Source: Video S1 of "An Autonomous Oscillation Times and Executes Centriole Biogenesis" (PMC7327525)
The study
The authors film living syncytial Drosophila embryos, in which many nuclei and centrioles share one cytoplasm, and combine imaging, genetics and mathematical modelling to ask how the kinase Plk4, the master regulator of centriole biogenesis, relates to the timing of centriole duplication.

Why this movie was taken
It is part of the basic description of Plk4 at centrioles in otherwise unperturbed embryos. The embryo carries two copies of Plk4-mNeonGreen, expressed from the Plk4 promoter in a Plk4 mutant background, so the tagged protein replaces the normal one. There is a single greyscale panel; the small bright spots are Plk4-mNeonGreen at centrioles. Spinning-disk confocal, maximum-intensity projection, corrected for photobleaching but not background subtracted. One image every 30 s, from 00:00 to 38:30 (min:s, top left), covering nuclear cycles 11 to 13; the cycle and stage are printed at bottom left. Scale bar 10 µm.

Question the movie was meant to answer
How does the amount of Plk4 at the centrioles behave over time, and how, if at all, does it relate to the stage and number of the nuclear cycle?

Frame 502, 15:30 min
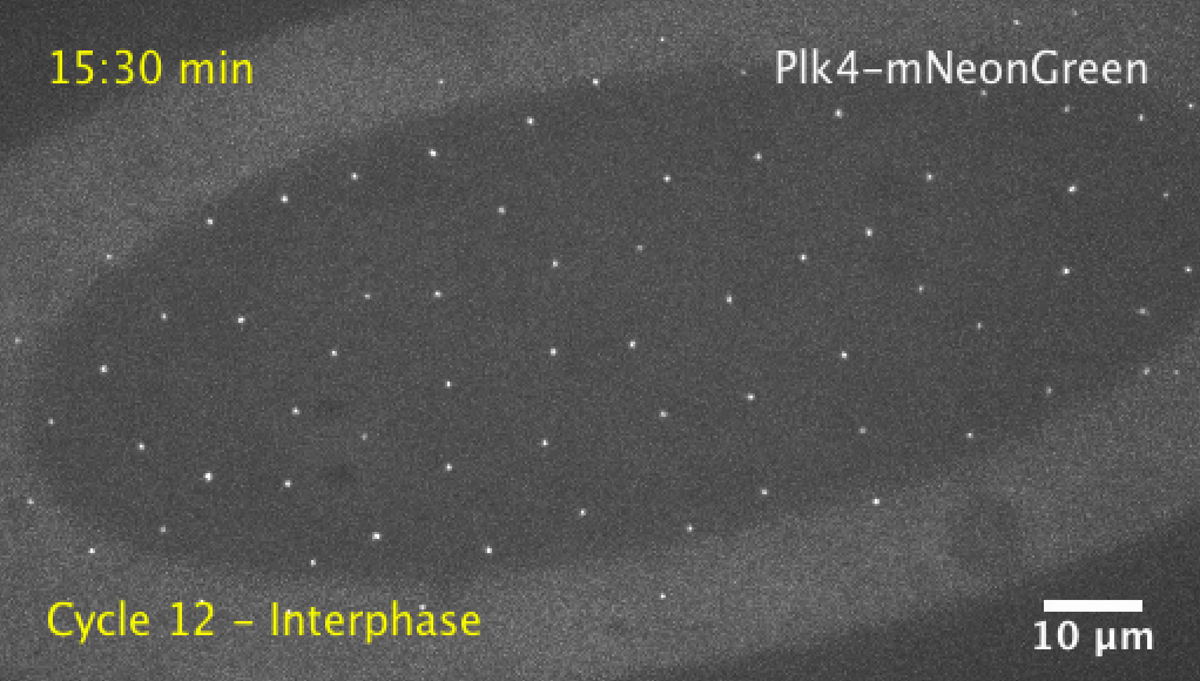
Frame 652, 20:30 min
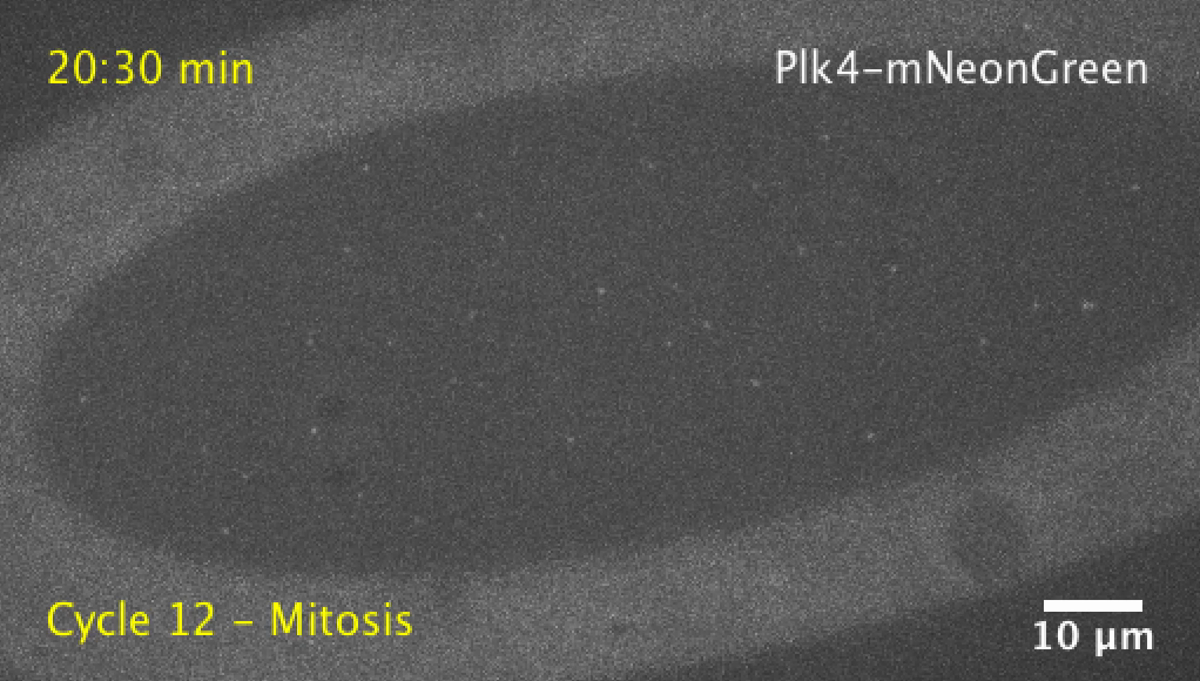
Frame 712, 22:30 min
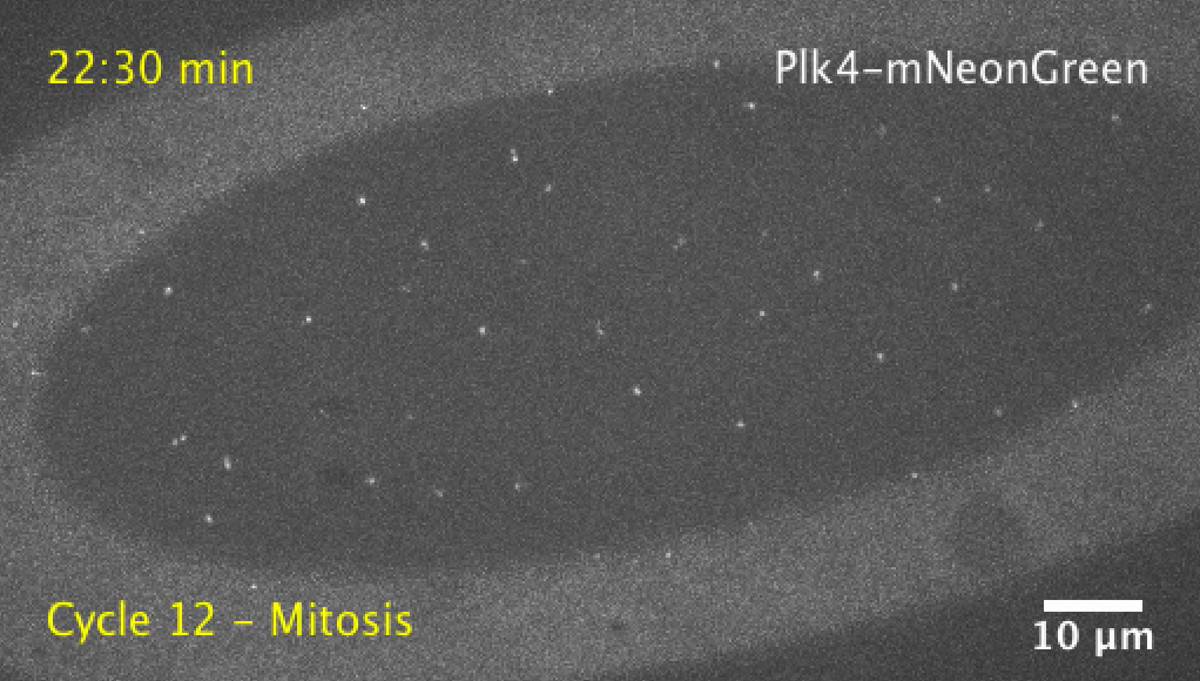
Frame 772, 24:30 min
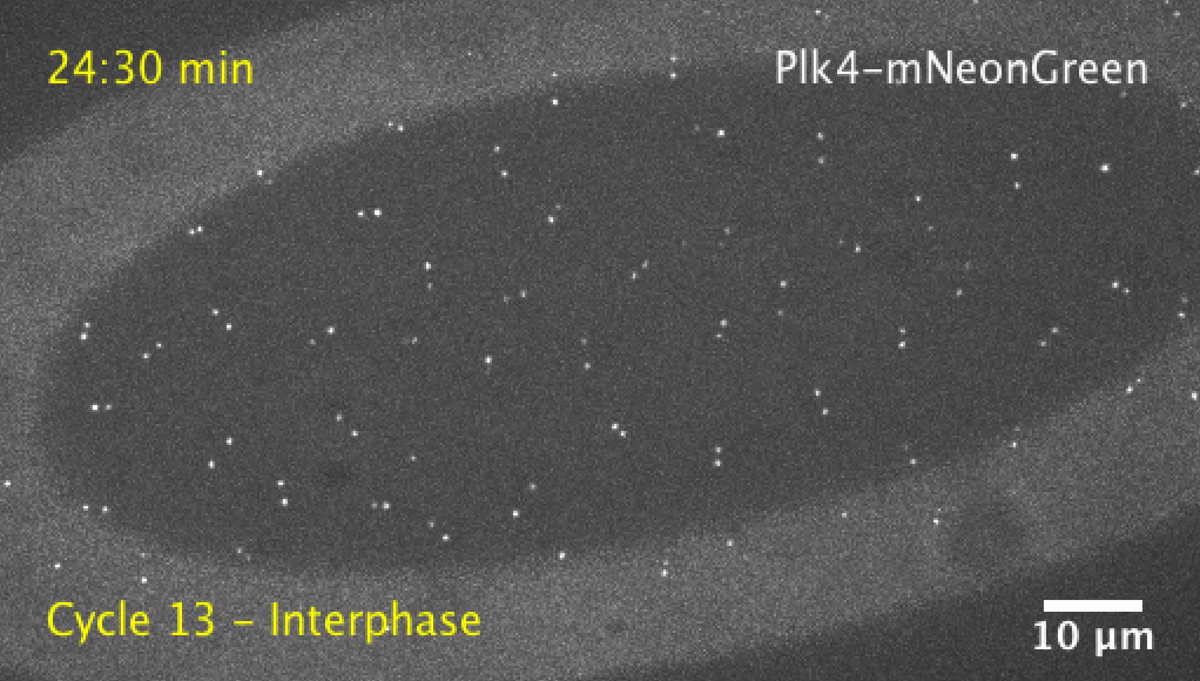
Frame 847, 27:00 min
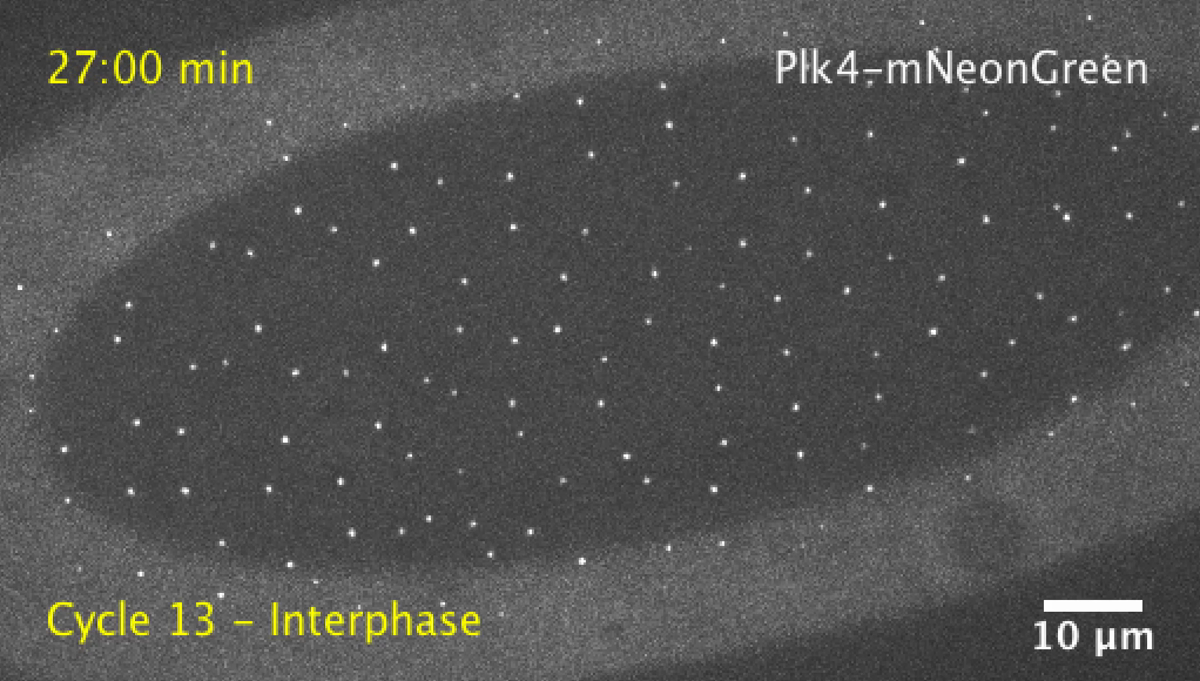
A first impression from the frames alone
Single centrioles may drop Plk4 in a rapid, switch-like step, so the smooth field-wide decline could partly come from staggered abrupt releases. Seen: the cycle 12 centriole stays near its peak at 16:30, when its neighbours have already faded, and is near the haze by 18:00. The cycle 13 centriole is bright at 35:00 and close to the haze one minute later; neighbours with the same small drift allow it to be followed. The field as a whole takes about 5-9 min to empty. Inference: each centriole may hold Plk4 until a local threshold is crossed (for example multisite autophosphorylation that weakens Asterless binding) and then release it quickly. A population average would hide this and make the oscillation look more sinusoidal than it is at one centriole.

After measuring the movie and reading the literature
Most centrioles lose Plk4 gradually, not in steps
Of 160 centriole traces followed in one fly embryo, only 6 fitted a sudden loss of the enzyme Plk4 and 127 clearly fitted a gradual one, although centrioles differ by about a minute in timing and a minority fall faster than average.

In fly embryos Plk4 gathers at centrioles early in each cycle and is mostly gone by mitosis. The first reader saw two centrioles stay bright after neighbours had dimmed, then fade quickly, and asked whether every centriole drops its Plk4 in one step that averaging blurs.

What could not be tested comes first. This movie has no constant centriole marker, images are 30 s apart, and no reduced-activity Plk4 is shown. Fast cases therefore cannot be separated from loss in depth, and the suggested autophosphorylation threshold is untested.

The first example is real. In cycle 12 one centriole brightens while neighbours fade; at 16:30 it has 1.23 times its early signal, the highest of 53 (median 0.60), then loses 72% in a minute and fades over another minute or so. It dims in place. The second, most likely track 91 in cycle 13, dims by three quarters between 35:00 and 36:00 but remains visible for a minute more. Display clipping exaggerates plateaus, so I fitted only unclipped pixels.

As a general rule the step fails. Of 160 traces, 6 prefer a step (2/53 and 4/107), 127 a gradual fall (43 and 84) and 27 are undecided. The same test recognises 373 of 400 simulated steps and calls none of 400 gradual ones a step. Two of the six lie at the embryo margin and vanish between images.

Two measurements favour the first reader in part. Single falls are somewhat steeper than the field: median 3.55 and 3.44 min against 4.3 and 4.9, with half-release times spread by about 1 min. And 27 of 160 traces fall within 1.8 min, where one shared speed predicts about 4%. Slow fits are in excess too, so this may be varied slopes or noise with heavy tails.

A second embryo with Sas-6-mCherry gives 26 gradual, 1 step-like and 7 undecided of 34, though its aligned curve was no steeper than its mean. In the 6 centrioles with continuous Sas-6, Plk4 fell and Sas-6 did not; yet several of the steepest apparent losses there removed both signals.

The paper already plots single centriole pairs falling over minutes (Fig S1C) and proposes release after several phosphorylations of each Asl receptor (Fig 3). A switch in each of many receptors would still empty a centriole smoothly (inference). Human work reports averages hiding steep STIL and HsSAS6 gain, not Plk4 loss steps. The ordinary reading is gradual release with modest differences between centrioles.

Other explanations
Probabilities are not exclusive, because 2-4 may coexist with the best explanation.
1. Switch-like release at every or most centrioles, hidden by staggering: about 3%. For: track 76, tracks 74 and 107. Against: 6/160 step-like, 127/160 gradual.
2. A real faster-releasing minority: about 35%. For: 27/160 tracks with width <=1.8 min against about 4% expected; tracks 74, 76, 107, 126 dim in place. Against: no constant marker; an equal excess of slow fits suggests noise with heavier tails than my simulation, such as focus jitter; tracks 8 and 30 lie at the embryo margin and vanish between images.
3. Depth or focus loss makes some fast drops: about 40%. For: in mmc4 several of the steepest Plk4 losses (tracks 26, 33, 21) coincide within one image with loss of Sas-6, and the two channels share weak image-to-image fluctuations (r=0.10, p=0.008, n=40; r=0.02, p=0.86 in the 6 best). Against as the cause of the ordinary fall: in the 6 centrioles with continuous Sas-6, Plk4/Sas-6 drops from 2.3 to about 0.6.
4. Display saturation makes false plateaus: a contributor (track 76 had 5-9 clipped pixels to 16:30), but not enough for its 72% loss in clip-excluding fits.
5. Random noise alone for track 76: unlikely (0/200 simulated gradual traces called step-like), though it was picked as the most extreme of many.

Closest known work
Nearest: PMC7327525 (source, opened): same data, single traces and receptor-level release model; lacks an aligned single-centriole steepness test.
PMC6777370 (opened, passages): human cells; single-cell traces show steep, sometimes stepwise STIL and HsSAS6 gain hidden by averages, and rapid Plk4 fall after its peak. Same logic about averages; differs in species, hours-long timescale and protein.
PMC9442473 (opened, passages): same lab and line; calls the centriolar Plk4 decline more gradual than the abrupt stop of growth; agrees at population level.
PMC6472344 (opened, passages): human Plk4 dissociation from centrioles is controlled by autophosphorylation; no stepwise release.
PMC5881511, PMC10659181, PMC6197440: search abstracts only.
Left as new: only the measurement that single releases are mostly gradual, staggered by about 1 min, with varied slopes, in one embryo.

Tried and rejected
First two trackers failed because drift reaches 30 pixels per image and labels gave false spots; replaced by global shift, local flow and assignment, checked on overlays. Cycle 11 not tested: tracks too poor. A filter that dropped tracks lost while bright would have hidden abrupt losses; those tracks were put back. Raw sums rejected for clipping. Fixed channel offset in mmc4 failed; per-image offset used, but Sas-6 was continuous in only 6 centrioles, Sas-6 is itself clipped in 56-77% of measurements, and mmc4 Plk4 is clipped in 95-100% of spots to about 6:00. Release time v peak: r=-0.19 p=0.2 (cycle 12), r=-0.29 p=0.01 (cycle 13). Neighbours share release time in cycle 13 (0.99 v 1.23 min, p<0.001), not in cycle 12 (p=0.43).

